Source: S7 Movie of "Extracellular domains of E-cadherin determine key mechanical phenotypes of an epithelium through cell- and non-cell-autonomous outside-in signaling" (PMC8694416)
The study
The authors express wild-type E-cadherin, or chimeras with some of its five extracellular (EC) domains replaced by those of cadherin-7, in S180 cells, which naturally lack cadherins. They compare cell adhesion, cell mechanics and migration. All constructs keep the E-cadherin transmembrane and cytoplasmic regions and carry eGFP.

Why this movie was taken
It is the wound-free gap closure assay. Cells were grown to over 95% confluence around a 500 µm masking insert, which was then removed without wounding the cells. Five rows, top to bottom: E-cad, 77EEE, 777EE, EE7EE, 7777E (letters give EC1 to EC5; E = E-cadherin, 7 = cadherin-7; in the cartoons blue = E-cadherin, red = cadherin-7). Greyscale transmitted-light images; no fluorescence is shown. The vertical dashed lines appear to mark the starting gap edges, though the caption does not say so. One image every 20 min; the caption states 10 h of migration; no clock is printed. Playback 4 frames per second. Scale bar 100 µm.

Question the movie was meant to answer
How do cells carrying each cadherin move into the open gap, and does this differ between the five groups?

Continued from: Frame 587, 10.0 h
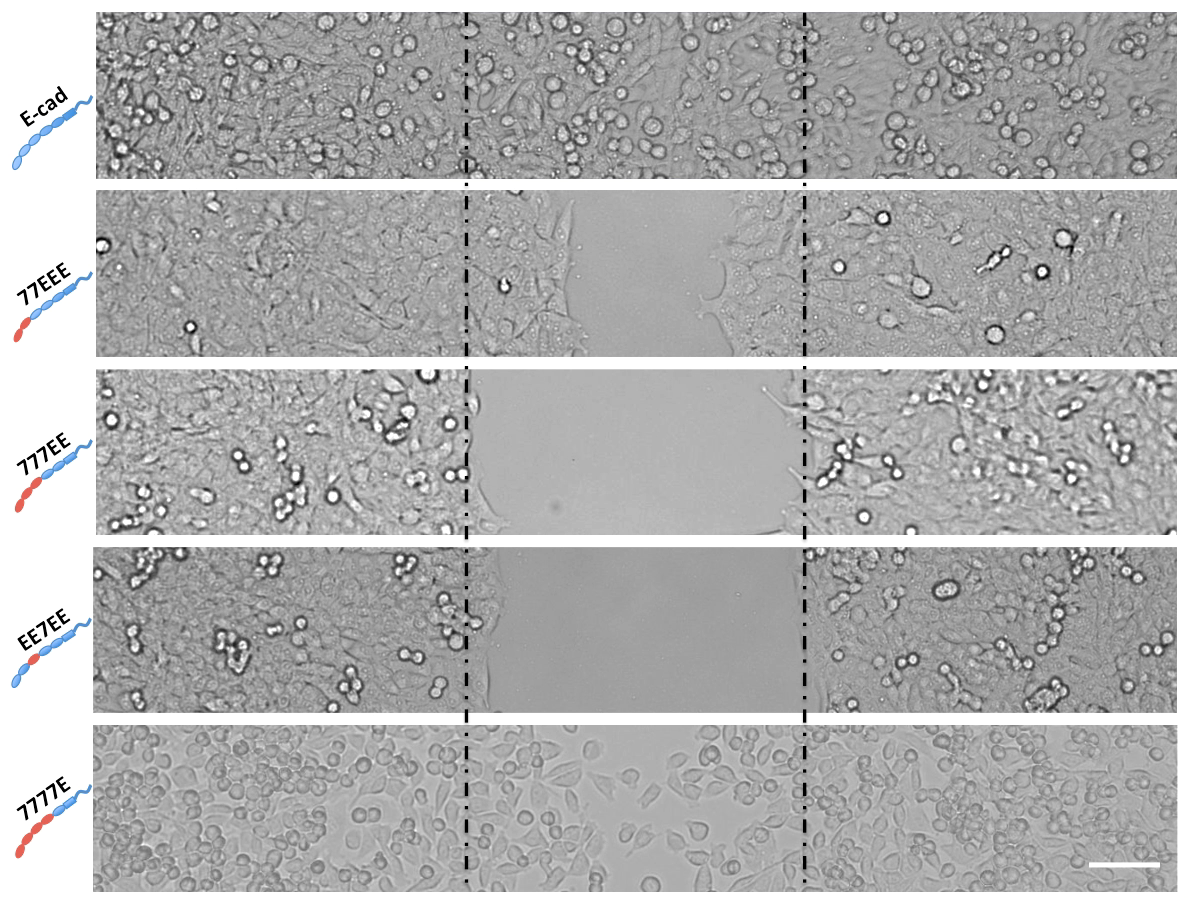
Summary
S180 cells lack cadherins of their own, so each construct probably supplies most of their cadherin adhesion. Because the E-cadherin tail is shared, the extracellular domains should set how cells balance holding neighbours against crawling. At 0.0 h all gaps were empty, but the 7777E layer was visibly looser.

E-cad cells advanced as joined fronts by 3.3 h. By 6.0-6.4 h pointed leaders reached out from the edges, processes from opposite fronts first touched around 7.1 h and cells bridged the gap by 7.7 h, and it was nearly filled by 8.5 h. 77EEE cells advanced more slowly as a continuous sheet, alternating pointed protrusions with smooth arcs, and left roughly 200 µm open at 10.0 h. 777EE cells extended processes, but their bodies barely followed. EE7EE edges crept 30-50 µm on one side, as flat, spread cells, and hardly moved on the other, while round cells behind them clumped and regrouped. 7777E cells crawled separately, increasingly pear-shaped or angular, and were scattered across the strip by 10.0 h without sealing it. Behind several edges, round cells became pairs, so division probably contributed some crowding.

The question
The movie partly answers it. The five groups clearly differ within this recording. E-cad closes collectively (6.4 and 8.5 h), 77EEE narrows its gap as a sheet (6.4 to 10.0 h), 777EE and EE7EE leave more than 80% of theirs open (0.0 against 10.0 h), and 7777E occupies its gap as individuals (6.4 to 10.0 h). Cohesion alone therefore does not predict advance.

Why they differ is not shown. There is one field per construct, starting density, edge position and round-cell numbers are unequal, and neither expression, junctions nor forces are visible. In the paper's confocal movie the 7777E panel is about half as bright as the others or less, so lower expression is possible there, although display settings are unknown. Focus changes affect 7777E outlines, each image is held for about 20 frames, and the last new ones come at about 9.4-9.6 h, so short-term rates and the end state are uncertain. The 7777E gap is populated rather than closed, so one closure measure would hide two modes.

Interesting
1. EE7EE keeps E-cadherin EC1-EC2 yet nearly stalls, while 77EEE lacks them and advances. Both sheets that advance well (E-cad, 77EEE) carry E-cadherin EC3, and both that stall (777EE, EE7EE) carry cadherin-7 EC3. EC3, or its match with neighbouring domains, may affect adhesion or its coupling to movement. Confidence is low to moderate, since clones could differ and 7777E also moves without E-cadherin EC3. Expression-matched independent clones, EC3 point mutants and traction-force measurements would test it.

2. Round EE7EE cells stay clustered and regroup for hours without visibly flattening, over a layer that is itself spread; one joined pair persists from the first hours to the end. They may hold one another better than the layer below, or be dying. In the paper's dispase movie, EE7EE sheets freed from the substrate break into round clumps joined by long tethers, so strong local attachment within an uneven sheet is plausible. The clustering is clear, the cause uncertain. Viability dye, integrin and paxillin staining, and plating on denser fibronectin would separate these.

3. 77EEE edges form concave arcs between pointed tips, while 777EE processes reach out without bringing their bodies along (both at 8.5 and 10.0 h). Edge tension and weak rear release are possible causes. The shapes are certain, the mechanics guesswork. Live actin and myosin imaging, laser cuts of arcs or rear contacts, and mild myosin inhibition would test them.

